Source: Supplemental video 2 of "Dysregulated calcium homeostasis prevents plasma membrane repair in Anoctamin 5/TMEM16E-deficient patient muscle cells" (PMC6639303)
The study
Recessive mutations in ANO5, a member of a family of calcium-activated ion channels and lipid scramblases, cause adult-onset muscular dystrophies. The authors made an immortalised myoblast line from a patient with Miyoshi muscular dystrophy type 3 (MMD3; homozygous ANO5 c.2272C>T). They injure the plasma membrane of healthy and patient cells, often with a pulsed laser, and compare how the cells respond.

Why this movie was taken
ANO5 has been localised to the endoplasmic reticulum (ER), so the authors filmed the ER during injury. This is the patient cell; a companion movie shows a healthy one. The cell expresses RFP-KDEL (red), a marker of the ER lumen. The membrane is injured focally by laser at the top left of the frame. Live spinning disc confocal imaging, single panel. The printed clock runs from 0 to about 41 s; the exact moment of injury, the frame interval and the scale are not given.

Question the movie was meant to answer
What, if anything, happens to the ER of a patient myoblast after a focal laser injury, where in the cell, and when?

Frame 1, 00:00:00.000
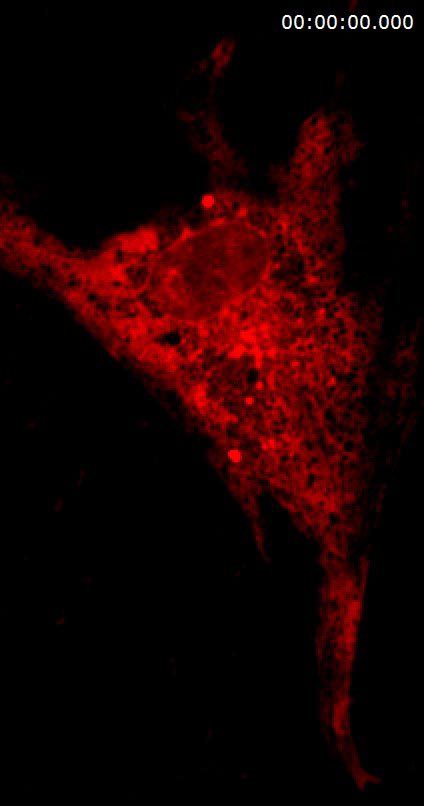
This patient myoblast, homozygous for the ANO5 mutation, fills its cytoplasm with endoplasmic reticulum, one continuous membrane network that folds proteins, makes lipid and stores calcium. RFP-KDEL is retained inside that network, so its signal maps the ER lumen and says nothing directly about the plasma membrane or calcium. In muscle cells generally, a plasma membrane tear lets in calcium, which triggers repair. The ER can take up some of that calcium, and ANO5, a calcium-activated protein of the ER, is a candidate for supporting this by passing chloride as counter-ion or by scrambling lipids. The laser will test how an ER lacking normal ANO5 copes with that load.

For now the network looks intact and connected. It is densest around the nucleus, whose envelope, continuous with the ER, shows as a thin rim; it opens into a finer mesh through the cell body and extends into the long processes, including the arm nearest the injury side. The small dark gaps are probably mitochondria, vesicles or vacuoles that exclude the marker, and the few bright round spots may be clumped reporter or dilated ER. No local swelling, fragmentation or loss of lumenal signal marks a wound, so this serves as the baseline.

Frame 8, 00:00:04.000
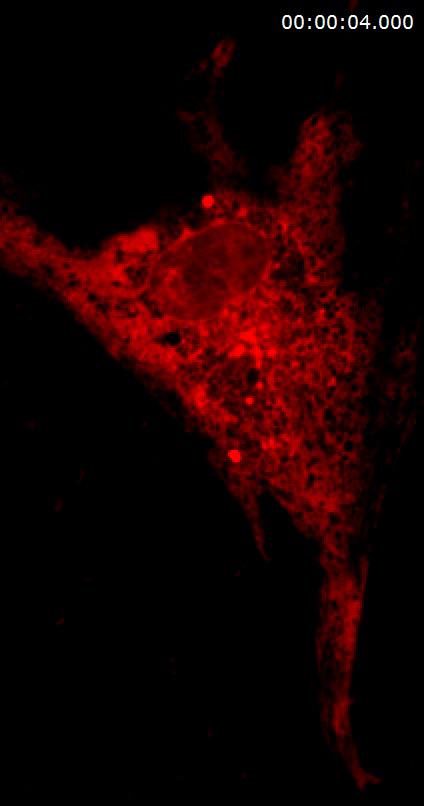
The patient cell's ER holds its form over these four seconds. The nuclear envelope, the dense perinuclear ER, the dark marker-free compartments and the bright round spots all keep their shape and place, and the arm toward the injury side shows no swelling, break or local loss of lumenal RFP-KDEL. Small shifts in the fine mesh are no more than ordinary ER motion or frame-to-frame noise. The slight, fairly even dimming across the cell is more likely bleaching than leakage from a wound, which should begin locally.

This steadiness means the network is not fragmenting on its own despite the ANO5 mutation, at least at this resolution. Either the laser has not yet fired, or any calcium that has entered has not yet altered ER shape; this marker cannot separate the two.

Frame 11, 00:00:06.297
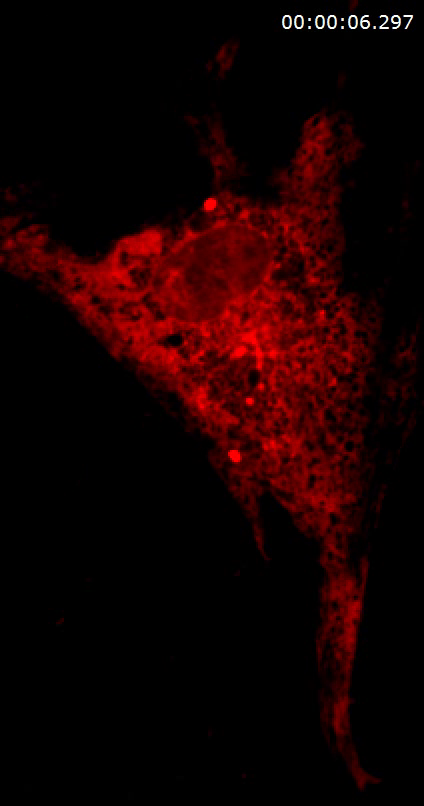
The wound has most likely just been made, during a 2.3-second pause in a recording that otherwise runs at about one image per second. The patient cell's ER is now disrupted in the arm on the injury side, where the RFP-KDEL-filled mesh has broken up into curled, coarse pieces separated by dark gaps, with faint remnants beyond its upper edge. The laser probably tore or vaporised ER along with the plasma membrane; bleaching could contribute to the lost signal, but would not rearrange the network. The slender process above the nucleus is also affected: it loses about a fifth of its signal, and the fine strand joining its tip to its base is no longer visible, through breakage or by moving out of the focal plane.

The cytoplasm recoils away from the damaged arm, by about 4% of the nucleus's length at the arm's base and about half that at the nucleus, while the far end of the cell stays put. This gradient suggests released cortical tension or calcium-triggered actomyosin contraction rather than stage drift. Calcium is probably entering, but the perinuclear and distal ER show no clear swelling or fragmentation, so any response of the cell body has yet to appear.

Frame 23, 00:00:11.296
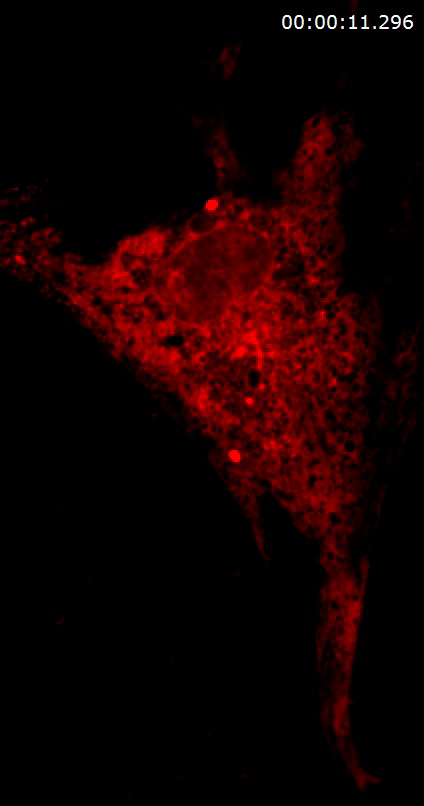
The patient cell's ER is now fragmenting outward from the wound, as a process that continues after the laser hit. In the injured arm, the partly connected mesh first develops gaps, then over a few seconds resolves into separate short pieces and beads, one condensing into a bright spot. The change then reaches the base of the arm and the cell margin running from it, where the ER edge turns ragged and granular. The pieces still hold RFP-KDEL, so many have probably pinched off and resealed. But the arm as a whole is down to a little over half its pre-injury signal, while the nucleus and distal process keep almost nine-tenths, so some lumen was probably torn open or has left the focal plane.

Direct laser tearing, which I favoured earlier, cannot by itself explain this delayed spread. Calcium diffusing inward from the wound is the likelier driver. In neurons, glutamate or a calcium ionophore splits the ER into isolated vesicles, although blocking NMDA receptors also stopped the ionophore's effect, so high calcium alone may not be enough (PMC2668765). Osmotic swelling or cytoskeletal collapse could contribute. The nuclear envelope and distal ER remain intact, and the recoil has slowed to a creep, so the response is still graded with distance.

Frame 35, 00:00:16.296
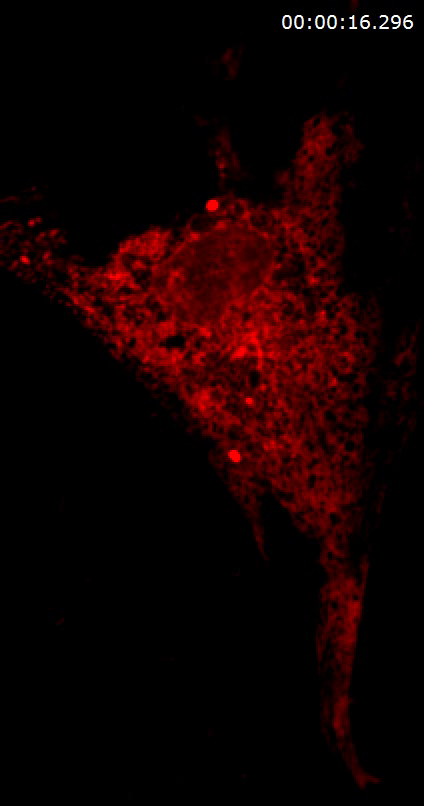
The patient cell's ER disruption is advancing from the injured arm into the cell body, reaching the dense ER between the arm and the nucleus. Over these five seconds, the RFP-KDEL-filled network there gradually coarsens: dark gaps widen, the junction with the arm thins into short strands and grains, and the ER along the nearby margin becomes more beaded. The arm's pieces separate further and show no sign of rejoining, so any fusion that normally keeps the network continuous is not keeping pace with breakage.

The nucleus and bright landmarks now barely move, so recoil is not pulling this ER apart. A graded advance without whole-cell movement fits inward-spreading calcium, possibly with water entry swelling the cytosol between ER elements, though neither is measured here. The fragments largely stay in place, perhaps held by cytoskeleton. The nucleus keeps its outline, and the ER in the far half and long distal process retains its mesh, so damage remains strongest toward the wound.

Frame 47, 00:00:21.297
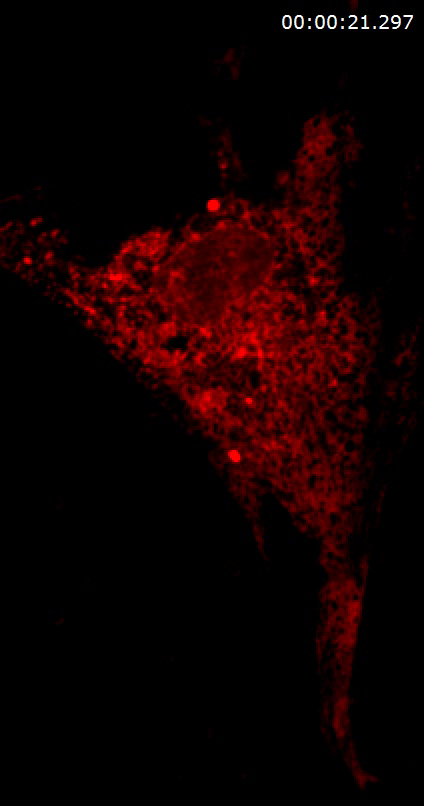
The patient cell's ER keeps breaking up on the injury side, and the disruption now extends along the wound-facing margin to the cytoplasm below the nucleus. Between arm and nucleus, the RFP-KDEL-filled network thins gradually into short strands and grains separated by wider gaps. Farther along, the ER around the dark marker-free compartment becomes coarser, and a patch beyond it condenses into a brighter clump. The thin process above the nucleus also looks more beaded, though its signal is weak.

The advance is gradual, with no sudden jump. Free calcium could probably cross this distance faster, so the pace may reflect buffering, or the time ER membranes need to constrict and divide once calcium stays high. Continued spread suggests the trigger persists, perhaps because the wound is still open, but this marker cannot show resealing. The nuclear envelope keeps its outline and the distal ER its mesh, so the ER is not yet failing cell-wide. The arm's fragments show no reconnection.

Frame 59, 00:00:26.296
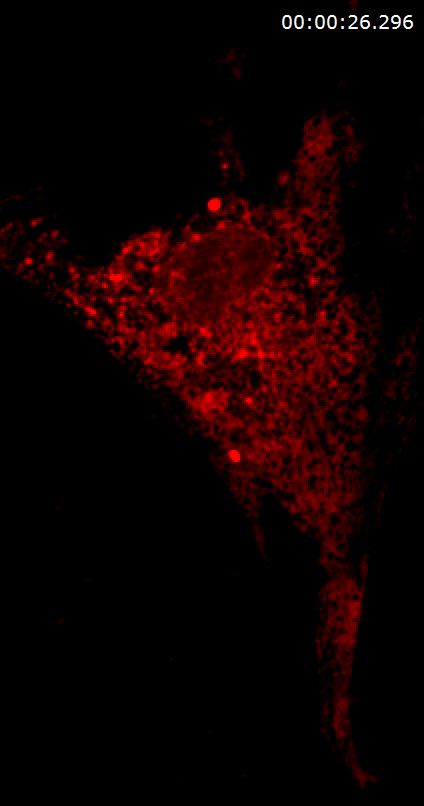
The patient cell's ER disruption is no longer confined to the injury side. The network flanking the far side of the nucleus, at the base of the upper arm, has been coarsening gradually and the change is now plain: its fine mesh gives way to thicker, shorter strands with wider gaps. A milder graininess appears in the mid-body, and the long distal process begins to look granular along one edge while its shaft stays filled. On the wound side of the cell, the dark marker-free compartment below the nucleus widens by roughly a third, either because a vacuole is swelling or because the breaking ER is drawing back from it.

With the nucleus and most bright landmarks almost still, traction is an unlikely cause. A persistent, spreading signal such as high cytosolic calcium fits better, although water entry could also separate ER elements. The far-side ER still appears partly connected, so it may be at an earlier stage of the breakup seen in the injured arm. The nuclear outline persists, and the arm's fragments keep RFP-KDEL without visibly rejoining. Neither ER recovery nor membrane resealing can be inferred yet.

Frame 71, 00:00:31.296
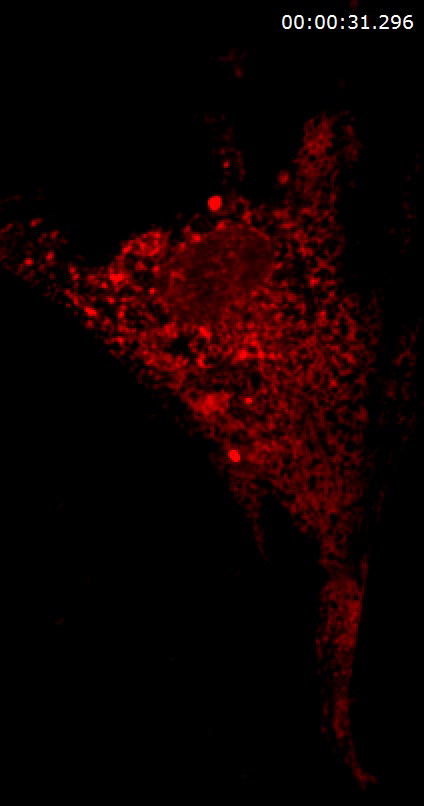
The patient cell's ER is still breaking up, and away from the wound the pace has not slackened; only the injured arm, already in pieces, has little left to change. On the far side of the nucleus, the RFP-KDEL-filled mesh continues to coarsen, with wider gaps between short, thick strands. Beside the dark marker-free compartment, the ER resolves into more distinct curled or ring-like pieces, and the mid-body below the nucleus grows grainier. The injured arm's fragments barely move and do not visibly reconnect.

The nucleus keeps its outline, but on the side facing the injured arm its rim, once a continuous band, is now a row of separate bright beads; a thin continuous line remains only on the opposite side. The beads may be ER clinging to the nucleus rather than the envelope itself, whose lamina and pore complexes probably brace it, whereas peripheral tubules depend on membrane-shaping proteins and fusion to stay connected. The distal process carries grains along one edge while its shaft stays filled. The continued spread suggests that whatever breaks the network is still acting across the cell body, although this marker cannot say whether calcium is still entering.

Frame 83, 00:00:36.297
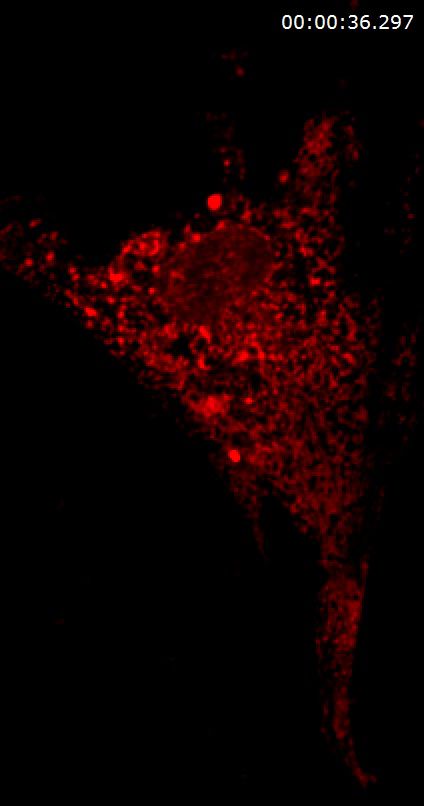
The patient cell's ER breakup keeps advancing away from the wound, now involving the far half of the cell body. Along the margin opposite the injury and through the mid-body, the fine RFP-KDEL-filled mesh steadily coarsens into short, thick strands separated by wider gaps. On the far side of the nucleus, where coarsening began earlier, many pieces now look separate. Bleaching could darken the gaps, but would not make strands shorter and thicker. Two round bodies, one above the nucleus and one beside the upper arm, enlarge or brighten over these seconds, as dilated ER or merging fragments might, or as bodies rising into the focal plane would.

Damaged regions have little left to change, while previously spared ER is still entering the same sequence. Sustained high cytosolic calcium remains a plausible driver, perhaps because the wound is still open or because ER lacking normal ANO5 takes up calcium poorly, as reported for injured cells of patients with ANO5 disease (PMC8090859); neither is measured here. The injured arm's fragments stay in place without rejoining. The nuclear outline persists with beads along its wound-facing side, and the grains in the distal process grow more distinct along its edge, though its shaft remains filled.

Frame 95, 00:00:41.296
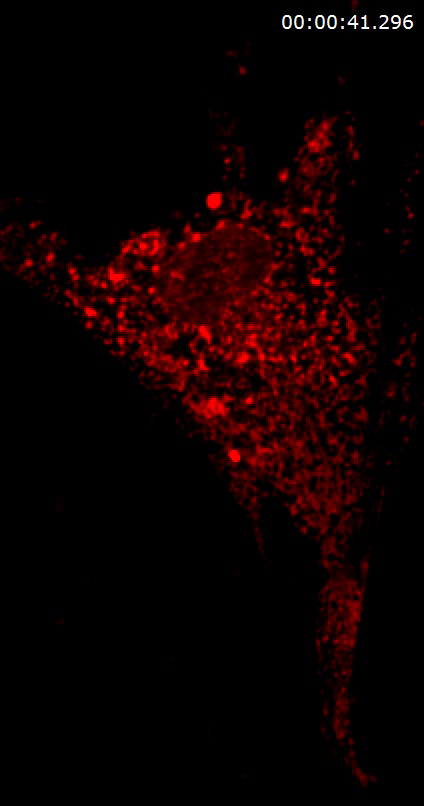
The patient cell's ER breakup continues to the end of the recording, now mainly converting coarse strands into separate grains across the cell body. In the once-dense ER just below the nucleus and through the mid-body toward the far margin, the remaining RFP-KDEL-filled mesh resolves into short pieces and beads, changing as fast here as at any earlier time. The distal process is milder but no longer spared: distinct beads line one edge and its thin end becomes a row of beads, while the thick shaft stays filled. Bleaching cannot account for this, because the grains end brighter than the same places were before injury. The nuclear outline persists, beaded on the side facing the wound, and the injured arm's pieces stay put without rejoining.

About 35 seconds after the probable injury, a focal wound has thus disrupted ER through most of the cell body, starting at the wound and reaching farther regions later. If the pieces are truly sealed off, they can no longer share lumenal calcium, which could further limit buffering. Prolonged calcium excess remains the best inference, but calcium and resealing are unmeasured, later recovery is possible, and ANO5's contribution requires comparison with healthy cells.

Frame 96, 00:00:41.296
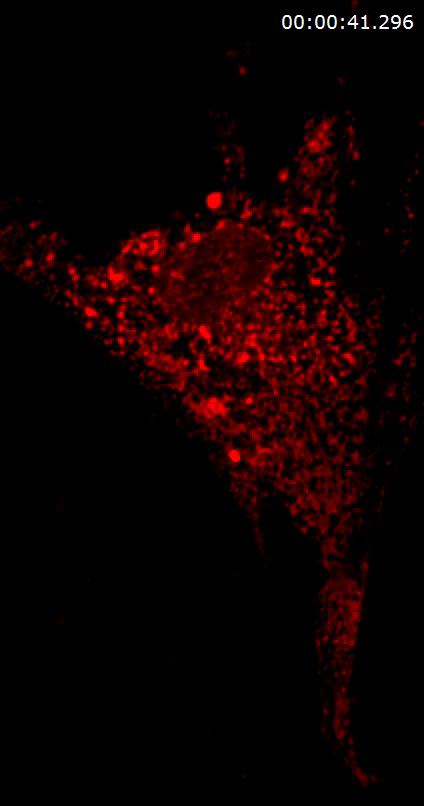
The patient cell shows no new ER behaviour here: the clock has not advanced, and every RFP-KDEL-filled grain, the nuclear outline and the distal process match the previous frame. This is the same moment held at the end of the recording, so the stillness does not mean that the breakup has stopped, that the fragments have stabilised, or that the membrane has resealed.

The last observed state therefore stands: ER fragmented through most of the cell body, a nucleus that keeps its outline but has a beaded rim on the wound-facing side, and a distal process with beads along one edge and toward its tip but a filled shaft. Because the breakup was still progressing in the preceding seconds, its final extent and any later re-fusion of the network remain unknown.

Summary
The ER is normally one continuous membrane network that folds proteins, makes lipid and stores calcium; RFP-KDEL maps its lumen. In this ANO5-mutant myoblast the network was connected and stable from 0 to 4 s. The wound was probably made in the recording's 2.3 s pause between 4.0 and 6.3 s, after which ER in the arm on the injury side lay in coarse pieces and the nearby cytoplasm had recoiled. By 11 s the arm's ER had resolved into short pieces and beads and the arm had lost more signal than the rest of the cell. Breakup then moved inward, reaching the ER between arm and nucleus by 16–21 s, the far side of the nucleus by about 26 s, and the mid-body and far margin by 36–41 s. More than half the recoil came at once and it had slowed to a creep by 11 s, so traction does not explain the later spread. Calcium entering through a persistent wound is the likeliest driver, with osmotic swelling possible; neither was measured. The nucleus kept its outline, but its rim broke into beads on the wound-facing side, and the distal process became beaded along one edge and toward its tip while its shaft stayed filled. No fragments visibly rejoined.

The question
After focal injury, the patient cell's ER fragments, first in the injured arm and then progressively through most of the cell body, most completely in the wound-facing half. Compare 0 s (continuous mesh), 11.3 s (arm fragmented), 21.3 s (wound side of the nucleus) and 36.3–41.3 s (most of the cell body). In the companion movie the healthy myoblast's ER also beads within about 4–6 s of injury, so fragmentation itself does not need mutant ANO5. There, however, it stays in the injured process and its root: ER in the cell body and around the nucleus is unchanged about 38 s after injury. The wider spread in the patient cell fits the reported failure of ER calcium uptake in injured patient cells (PMC8090859). But this is one cell of each kind, the healthy wound lies at the end of a long process far from the nucleus, laser dose may differ, and the patient cell dims by about 40% while the healthy cell body does not, so greater light exposure could contribute. Whether calcium drives the spread, whether the pieces are sealed, and whether they recover after 41 s are not answered here.

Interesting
First, the bright round body above the nucleus keeps its size until about 21 s, then grows in area by roughly half by 41 s, and another beside the upper arm brightens about twofold, while two lower in the cell hardly change. They could be dilated ER, merging fragments, or bodies moving into focus. Confidence is high for the enlargement, low for its cause. Z-stacks with an ER-membrane marker, and injury in osmotically balanced medium, would test this.

Second, fragmentation advances over about 30 s, probably slower than free calcium would diffuse, and has not slowed in the cell body by the end. Buffering, or slow membrane division, could set the pace. Confidence is high for the delay, low for the mechanism. Imaging cytosolic calcium with the ER, with and without external calcium or BAPTA, and photobleaching RFP-KDEL to test continuity, would separate these.

Third, faint ER beyond the far margin, perhaps in a neighbouring cell, also becomes beaded and regains signal between about 22 and 41 s, while this cell dims. Bleaching cannot explain a gain; a shared signal, light stress or a small focus change could. Confidence is moderate for the change, low for its cause. Uninjured controls and a plasma-membrane label would help.

